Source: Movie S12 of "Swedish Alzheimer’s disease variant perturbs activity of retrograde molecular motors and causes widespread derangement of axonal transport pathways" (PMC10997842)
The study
The authors differentiate human neural stem cells (H9-derived) into neurons for about 40 days, transduce them with normal (wild-type) amyloid precursor protein (APP) or APP carrying the Swedish variant, and film cargo moving in axons.

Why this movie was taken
It belongs to a pair (S11, S12) on lysosomes. Neurons were stained live with LysoTracker DeepRed, which labels acidic organelles, mainly lysosomes. From the order in the text, this one should be the Swedish APP neurons and S11 the wild-type APP neurons; no label in the frames confirms this. Single panel: a narrow strip along a neurite. Bright spots are taken to be LysoTracker-positive organelles; the white/green/blue tones look like an intensity display, not separate markers. Confocal live imaging, 63x; recordings are 30 s, probably 2 frames per second. The bar is probably 10 µm (from the matching figure). Which end faces the cell body is not marked.

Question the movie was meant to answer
How do LysoTracker-labelled organelles behave in axons of neurons expressing this APP variant, compared with wild-type APP?

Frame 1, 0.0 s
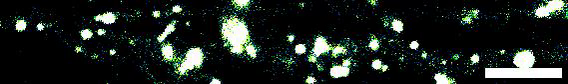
These human neurons keep acidic organelles along their neurites: mature lysosomes, late endosomes and autophagosomes that have fused with them. Their V-ATPase pumps protons inward, and LysoTracker accumulates where the lumen is acidic, so each spot reports a low pH rather than degradative capacity. In axons generally, kinesins carry such organelles outward along microtubules, and dynein brings maturing ones back to the soma, with frequent pauses. The Swedish variant makes APP a better substrate for BACE1, raising β-CTF and Aβ, and much of that cleavage occurs in endosomes. The movie asks whether neurons presumed to express this variant move their lysosomes differently, which needs the wild-type partner movie to judge.

At the start, the neurite region is well stocked with acidic organelles, unevenly spread: small single puncta lie beside larger bodies and crowded groups, with sparse stretches between. If the bar is 10 µm, the biggest bodies are about 3 µm across, too large for a typical single lysosome; they are probably clusters or swollen autolysosomes, enlarged further by saturation. The strip, about 11 µm wide with puncta at many levels, probably holds several neurites. A few elongated signals could be tubular, paired or moving organelles; one frame cannot show motility, and direction relative to the soma is unknown.

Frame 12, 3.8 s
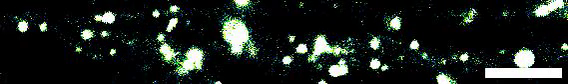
The neurons are transporting only a few of their acidic organelles, while most of the larger bodies stay put. One punctum leaves the edge of the largest body and runs about 5 µm along the neurite, if the bar is 10 µm. It averages roughly 1.3 µm/s, slowing midway and then speeding up again. Such a directed run fits kinesin or dynein pulling along microtubules, and the slowing could reflect motor competition or an obstacle. The punctum is already resolvable beside the large body at 0.0 s, so it is more likely a departing neighbour than a bud; dim signal stays behind where it had been.

Another punctum travels the opposite way for about 1.5 µm, mostly early, then nearly stalls; a third creeps along the lower edge. Transport is therefore bidirectional across the strip, though the soma's side is unknown. The elongated signal separates into a small punctum and a shorter remnant: either a tubule dividing or two touching organelles parting. The stationary bodies may be tethered or lack active motors, which does not by itself indicate a Swedish APP effect.

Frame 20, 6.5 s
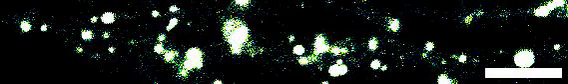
The neurons keep hauling a few acidic organelles while most stay parked, and now a stalled one starts up. The punctum that probably left the largest body earlier continues the same way, covering about 2.3 µm at roughly 0.85 µm/s, slower than before. It slides past a larger, almost stationary organelle and reaches the dim edge of the next cluster. The two remain distinct after their close approach, so it shows passage rather than fusion, perhaps on a neighbouring microtubule or in another neurite.

Farther along, an organelle sits still until about 5.1 s, then runs about 2 µm in the same direction at near 1.4 µm/s. Such an abrupt start fits motor engagement or release from a tether, and shows that a pause need not mean lost motility. A smaller punctum moves about 1 µm the opposite way, mostly early.

One elongated body resolves into two puncta, more likely touching organelles separating than fission, though either is possible.

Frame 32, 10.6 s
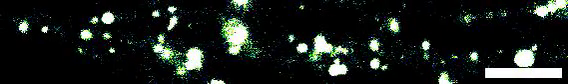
The axons' mobile organelles now converge on parked ones, alternating runs with pauses, and one reverses direction. The long-distance runner sits at the next cluster's edge until about 7.2 s, then resumes the same way, covering roughly 1.7 to 2 µm at 0.8 to 0.9 µm/s. It joins the cluster's outline by 9.2 s and can no longer be resolved by 9.9 s. Docking, fusion or passage at another depth could all explain this; a bulge on the cluster's far side at 10.6 s hints at passage.

A small punctum runs the opposite way, about 3 µm at up to about 1 µm/s after a slow start, and reaches the edge of the large round body, still distinct. On the near side of that body, the punctum that had moved 1.5 µm and stalled at the start now turns back, retracing about 1.4 µm, mostly between 7.5 and 8.5 s. The same cargo can therefore travel both ways, which fits opposing motors on one organelle or capture by a microtubule of the other polarity. The organelle that started abruptly near 5.1 s makes no further progress and slips back slightly.

Most other organelles jitter or creep, as expected for tethered or confined cargo. This mixture alone does not reveal a Swedish APP effect.

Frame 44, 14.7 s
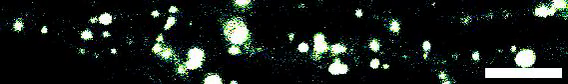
The neurons' moving organelles pass crowded, parked ones more clearly than they fuse with them. The punctum that had reached the large round body slides around its edge as a bump that stays recognisable throughout, reaches the far side by 14.0 s and is clear by 14.7 s, having covered about 2.9 µm at roughly 0.7 µm/s. Its unbroken path favours passage over fusion followed by budding.

The cluster that took in the long-distance runner loses its far-side shoulder between 11.2 and 11.9 s, while the adjacent dim organelle brightens and becomes separate, then stays put. This strengthens the passage reading, with the runner probably now parked there, though the hand-off is not resolved. A lobe on the largest body also resolves as a separate small organelle as the body's own LysoTracker signal falls. The lobe hardly moves, so this is more likely an existing neighbour revealed by dimming than fission.

Another punctum creeps along the strip's upper margin, then moves about 1.8 µm into view in the second before 14.0 s, most of it in one step near 3 µm/s, and nearly stops: probably a fast motor-driven burst. Most organelles still jitter in place, so brief runs punctuate a largely parked population.

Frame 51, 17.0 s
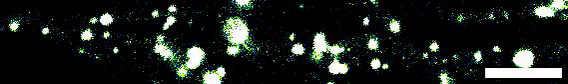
The neurons are restarting several paused organelles at once, in both directions, while most acidic organelles stay parked. Probably the same punctum that emerged past the large round body continues its run, covering about 2.2 µm at close to 1 µm/s, which strengthens passage over fusion. Toward it comes a punctum that lingered until about 15.7 s, then advanced about 1 µm and left dim signal behind. The organelle that entered from the upper margin also stalls until 16.4 s, then moves about 1 µm deeper into the strip. Such stop-and-go motion fits motors re-engaging or tethers releasing.

At the lower margin, a punctum closes on a large body by 15.0 s, parts from it by 15.7 s, and returns to its shoulder by 17.0 s. This reversal suggests a loose tether or opposing motors, with no sign of fusion, though the strip's edge crops it. Even one larger, parked body shifts about 0.7 µm after 16.4 s, so parking is not absolute.

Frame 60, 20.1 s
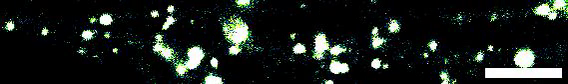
The neurons show no new long runs in this interval. Paused organelles instead take short steps, and close contacts form and part without clear fusion. The small organelle that probably entered from the upper margin advances about 1.7 µm deeper in two steps, after 17.7 s and after 18.4 s. By 19.1 s it abuts another organelle. The two remain resolvable to 20.1 s, so this is contact or overlap, possibly docking. Its path lies largely across the strip, suggesting an oblique or crossing neurite, or a wide varicosity.

The lower-margin punctum leaves its large neighbour's shoulder again by 17.7 s, slips back slightly, then steps away by 19.1 s to a net 1.5 µm. Repeated reversal still fits opposing motors or a loose tether, with no fusion seen.

A crowded group near the upper edge resolves into two bodies from 19.1 s, more likely neighbours parting than fission. A small punctum near the isolated round body, possibly the earlier passer, creeps at only about 0.25 µm/s, so directed motion is mostly giving way to pausing.

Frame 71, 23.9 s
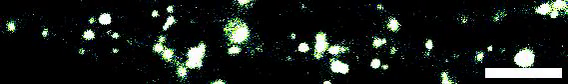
The neurons resume directed transport, and parked organelles again act as places where moving ones meet. Probably the same punctum that kept leaving its lower-margin neighbour now commits to a run toward the large elongated body nearby. It covers about 2.4 µm, quickening from roughly 0.5 to 1 µm/s after 21.8 s, touches by 22.5 s, then halts as a projection on the body's flank. Docking or overlap fits; saturation hides whether the membranes fuse. Its former neighbour slips mostly out of view after 22.5 s, so that contact was temporary.

Toward the strip's narrow, sparse end, a small organelle parked since about 7 s starts moving after 22.2 s and covers about 1.3 µm by 23.9 s. This is another late start after a long pause, again consistent with motor engagement or release from a tether.

The small organelle that abutted another at 19.1 s slides round it and lies beside it at 22.5 s. A dim punctum then appears about 1 µm beyond by 22.8 s, while a shoulder remains on the neighbour. It may have passed on, or it may still be the shoulder and the dim punctum a separate organelle. Most others only jitter or creep.

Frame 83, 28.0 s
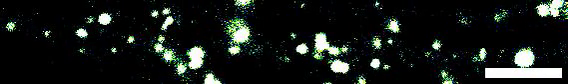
The neurons undo an apparent docking. The punctum that halted on the large elongated body's flank stays attached to 24.5 s, is separate by 25.2 s, about 1.5 µm from where it had halted, then fades out by 27.3 s. It leaves onward across the strip rather than back the way it came, so the stop looks like a pause beside the body. It probably left the focal plane, as loss of acidity would not explain its movement. This favours temporary contact over fusion, although a fragment budding off is possible.

Toward the strip's narrow, sparse end, the small punctum that started after 22.2 s continues for about 2 µm, fastest near 1 µm/s between 24.5 and 25.2 s, then slows, while a larger organelle behind it creeps almost 1 µm the opposite way, mostly before 25.9 s. Opposite-polarity motors or separate neurites could explain this. Another organelle, the one that started abruptly near 5.1 s, sits until 26.6 s, jumps about 0.9 µm in roughly 0.7 s, then slows, as if motors engaged briefly.

Two small organelles beside the far large round body converge into one elongated signal by 27.3 s, so contact or fusion cannot be distinguished. Most others remain parked.

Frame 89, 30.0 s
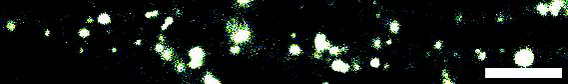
The neurons end the recording as they began, moving a few acidic organelles in short runs among a mostly parked population. One small punctum moves onto its neighbour by 29.0 s, when the two look like one compact spot. By 30.0 s the signal is elongated and extends past the neighbour's original position. The mover probably passed across, covering about 2.3 µm at roughly 1.1 µm/s, though fusion into a tubule cannot be excluded.

The pair that merged beside the far large round body shows two lobes again by 30.0 s. The smaller lobe now lies on the other side of its neighbour from where it approached, so passage across is more likely than fusion.

The runner at the sparse end advances another 1 µm or so. A larger organelle that had drifted and returned earlier again draws about 1 µm away from its big neighbour, in small steps, which fits a loose tether. From the lower margin, a punctum advances about 2.4 µm toward the two-lobed body in the mid-strip cluster, dimming as it nears, probably through defocus.

Cargo is therefore still motile and bidirectional, but whether Swedish APP alters it requires the wild-type movie and counts across many neurites.

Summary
Neurons pump protons into lysosomes, late endosomes and fused autophagosomes. LysoTracker reports that acidity, not degradative activity. In axons generally, kinesin and dynein carry these organelles in opposite directions along microtubules, interrupted by pauses and tethering.

Here a few small organelles made short runs among a mostly parked, jittering population. By 3.8 s one had run about 5 µm at roughly 1.3 µm/s while another moved the opposite way, stalled, and turned back after 7.5 s. Near 5.1 s a stationary organelle started abruptly, so a pause did not mean lost motility. From 7 to 17 s, movers reached larger bodies and one slid round a large round body, clearing it by 14.7 s and running on at about 1 µm/s. From 17 to 20 s, short steps and reversals replaced long runs. Directed runs resumed by 23.9 s, one after about 15 s of parking, and an apparent docking came apart by 25.2 s. Short runs continued to 30.0 s. Distances assume a 10 µm bar; motors and microtubules were not imaged.

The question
The movie answers this partly. In neurons presumed to express Swedish APP, acidic organelles remain motile and bidirectional. Of 23 organelles followed through all 30 s, 20 stayed within a 2 µm range. No uninterrupted run much exceeded 5 µm; even the longest journey, about 11 µm, was broken by pauses. Transport is not abolished, but it is short and interrupted.

In S11, presumed wild-type, one organelle travels about 60 µm in 22 s, near 2.7 µm/s, and others cover tens of micrometres both ways, past stationary ones. No such run appears here. The contrast fits impaired long-range transport and agrees with fewer moving, larger axonal lysosomes in human neurons with other APP mutations [PMC6315085]. It remains one movie each: S11 shows a single thin neurite, this strip is wider, crowded and more saturated, and the genotypes are inferred from text order. Counts across many neurites are needed. Anterograde and retrograde cannot be assigned because the soma's side is unmarked.

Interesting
First, moving organelles repeatedly slow or stop beside large parked ones, then separate, often continuing the same way (10.6 to 14.7 s, 22.5 to 25.2 s, 27.3 to 30.0 s). Parked bodies could be obstacles or sites of transient contact. I am fairly sure of the contacts but not their cause. Two-colour lysosome labelling with a content-mixing assay, plus labelled microtubules, could separate passage, kiss-and-run and fusion.

Second, the largest body, nearly saturated at 0.0 s, dims gradually on one side while the other stays bright, and a small lobe stands apart from about 11 s. The dimming side loses far more signal than the field as a whole, so bleaching alone is unlikely. A rearranging cluster, uneven acidity or local defocus remain possible; confidence in the cause is low. Unsaturated z-stacks with ratiometric pH probes, then correlative electron microscopy, would help. In JIP3-deficient human neurons, lysosome-filled axonal swellings coincide with disordered microtubules [PMC8748971], so crowded stretches like these deserve a microtubule label.

Third, the parked population is not fully immobile. A punctum at the strip's sparse end drifts one way until about 7.5 s, then more than 2 µm back, while its neighbour creeps the opposite way. A larger mid-strip body shifts about 1 µm, returns by 23.2 s and shifts again near the end. Opposite movements rule out whole-field drift. Loose tethering or opposing motors is plausible; longer tracking with acute dynein or kinesin inhibition could test it.

